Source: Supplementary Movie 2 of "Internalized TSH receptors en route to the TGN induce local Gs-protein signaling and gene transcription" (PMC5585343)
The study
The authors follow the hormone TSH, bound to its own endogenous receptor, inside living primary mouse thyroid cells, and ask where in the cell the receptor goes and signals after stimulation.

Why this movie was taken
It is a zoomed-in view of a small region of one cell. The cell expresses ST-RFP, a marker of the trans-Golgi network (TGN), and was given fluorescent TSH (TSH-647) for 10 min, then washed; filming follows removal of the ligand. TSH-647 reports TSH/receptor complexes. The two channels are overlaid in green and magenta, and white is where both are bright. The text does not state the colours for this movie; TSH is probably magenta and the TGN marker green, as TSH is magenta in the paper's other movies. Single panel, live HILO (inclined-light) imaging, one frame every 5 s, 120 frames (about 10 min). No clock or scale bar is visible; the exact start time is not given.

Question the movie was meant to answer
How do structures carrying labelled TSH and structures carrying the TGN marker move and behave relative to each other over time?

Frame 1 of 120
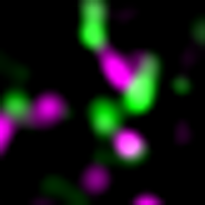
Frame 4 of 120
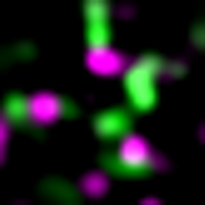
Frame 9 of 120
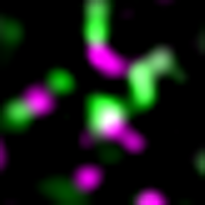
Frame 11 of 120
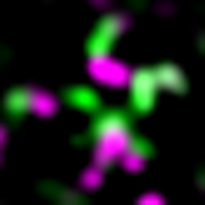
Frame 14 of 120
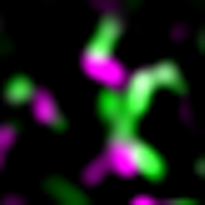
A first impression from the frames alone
TSH moves from carriers beside the TGN into ST-RFP-positive membrane within minutes, through long contacts rather than one clear fusion event. Seen: at the start most strong TSH signal lies in compact carriers beside TGN elements. By frame 42 it overlaps ST-RFP along the larger element, and after frame 61 it sits in a shared core that lasts to the end. My earlier measurements put the TSH share on ST-RFP-positive membrane at about 40% early and about 85% late, with total TSH in view changing little. Known: some cargos travel from endosomes to the TGN by the retrograde route. Inference: hormone with its receptor reaches TGN membrane after repeated docking and partial or brief fusion. The unusual part is the manner, since contacts deepen, reverse and deepen again for over a minute before net relocation. Wrapping or tight apposition below the resolution limit is not excluded.

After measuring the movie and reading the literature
TSH signal shifts onto TGN, mostly already published
In the one thyroid cell that could be examined, the labelled hormone signal shifts from spots beside the trans-Golgi network to nearly complete overlap with it within minutes, as the authors already report, but neither the amount handed over nor delivery by repeated contacts can be shown from these processed movies.

First, what could not be tested: membrane fusion, the amount of hormone delivered, and how much of the late overlap is colour bleed. The files hold one cell with ST-RFP, already processed, and no RFP-only control for the 647 channel. The one available test of contact-driven transfer went against it: hormone signal rises just as smoothly on green pixels away from any TSH-only structure (median ratio 0.52 to 0.90).

Thyroid cells take up TSH with its receptor, and the source paper says this cargo travels backwards to the trans-Golgi network. Early in the movie, compact TSH carriers lie beside ST-RFP elements; later the signals nearly coincide. The TSH share on ST-RFP-positive pixels climbs from 0.37 to about 0.85 and the correlation from 0.32 to 0.96, without growth of the TGN mask and above a rotated-image null. The first reader's overlap numbers are right.

The change is not special to this spot. Movie 2 is a 40-pixel piece of Movie 1. Outside it the share also rises, 0.42 to 0.82, in 19 of 20 tiles, and TSH-only peaks drop from 88 to 8. That is one cell, not a replication. It is the result the paper plots from 14 cells in Fig. 1d, and Fig. 1e prints three frames of this movie as fusion events.

Conservation of total TSH is not evidence, because histogram bleach correction was applied. In Movie 1's displayed units the loss outside the TGN is about three times the gain within it. The upper carrier fades during frames 17-31 while whole-field TSH on the TGN does not rise further. The larger element starts below the cell average and overtakes it around frame 40, so local handover is possible but not isolated. The largest reversals, frames 44-47, coincide with a separate fast carrier.

A quadruple-band filter set and rescaling of a bleaching channel could make weak bleed conspicuous; the steepening whole-cell ridge fits that. Near-empty bright TGN pixels early, persistent differences between objects and the blank basal panel argue against it as the whole story.

My judgement, an inference: retrograde delivery is probably real here, already published, and visually amplified. Long, repeated, partial fusion was shown in no event. Frequent endosome-Golgi contacts without observed fusion have been filmed in other cells (PMC10987540), so the manner has a precedent.

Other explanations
1. Processing plus ST-RFP bleed into the 647 channel, amplified as TSH bleaches (about 0.2 as main cause, 0.5 as contributor). For: histogram correction and a quadruple-band filter set; a narrow M-versus-G ridge in the whole cell whose slope rises from about 0.5 to 0.9; TSH signal on nearly all green pixels late (1st percentile M/G 0.49). Against: some bright green pixels have near-zero M until about frame 21 in Movie 2 (band-pass side lobes could cause this); basal panel shows no colocalisation, though its processing is unknown; persistent ratio differences (illumination effects only roughly removed). Decisive test not possible here.
2. Loss of TSH-only carriers (bleaching, recycling, leaving focus) rather than transfer (0.35 as contributor). For: in Movie 1 off-TGN signal falls 284 to 46 while signal in green rises 167 to about 250. Against: on-TGN signal does rise; units are not conserved.
3. Tight docking or wrapping below resolution without fusion (0.2). For: near diffraction-limited blobs, 5x interpolated. Against: late shapes match along extended tubules. Not excluded.
4. Chance overlap or focus drift (<0.05): null stays low and same-frame correlation exceeds time-shifted correlation in nearly all blocks (the exception is frames 1-20, lag 10: 0.43 against 0.41).

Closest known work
Nearest: PMC5585343 (opened), same movie and same claim. Left as new after it: only the manner (long, reversing contacts), which I did not establish.
PMC10987540 (opened in part): early endosomes and RhoBTB3 Golgi vesicles make transient, frequent kiss-and-run contacts without fusing in the imaging window, durations measured; HEK293 cells, other markers, no TSH cargo.
PMC9359993 (opened in part): FERARI kiss-and-run with cargo flow through sorting endosomes; endosomes rather than TGN.
PMC7093645 (opened in part): review of endosome-to-TGN capture.
PMC3972656 (opened in part): retrograde imaging methods; warns that Pearson is affected by bleed-through.
PMC9988951: search listing only, not opened, review of retrograde sorting.

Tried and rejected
Misregistration, mask growth, repeated frames and chance overlap: rejected. Fixed bleed as whole explanation: tested by TSH-poor green pixels, distance-controlled ratios and persistence of object ratios; weakened, not excluded. Gain change from background: background TSH noise fell, but histogram matching fixes background quantiles, so uninformative. Carrier-to-element signal balance: no matching whole-field gain, but units are not quantitative. Movies 3 and 4 as controls: no ST-RFP, not usable. Display scaling of the zoom: rejected, Movie 2 is about 40 native px of Movie 1 (correlation 0.99) at the same intensity scale. Element tracking by connected component was unstable because components merge, so a fixed box was used.

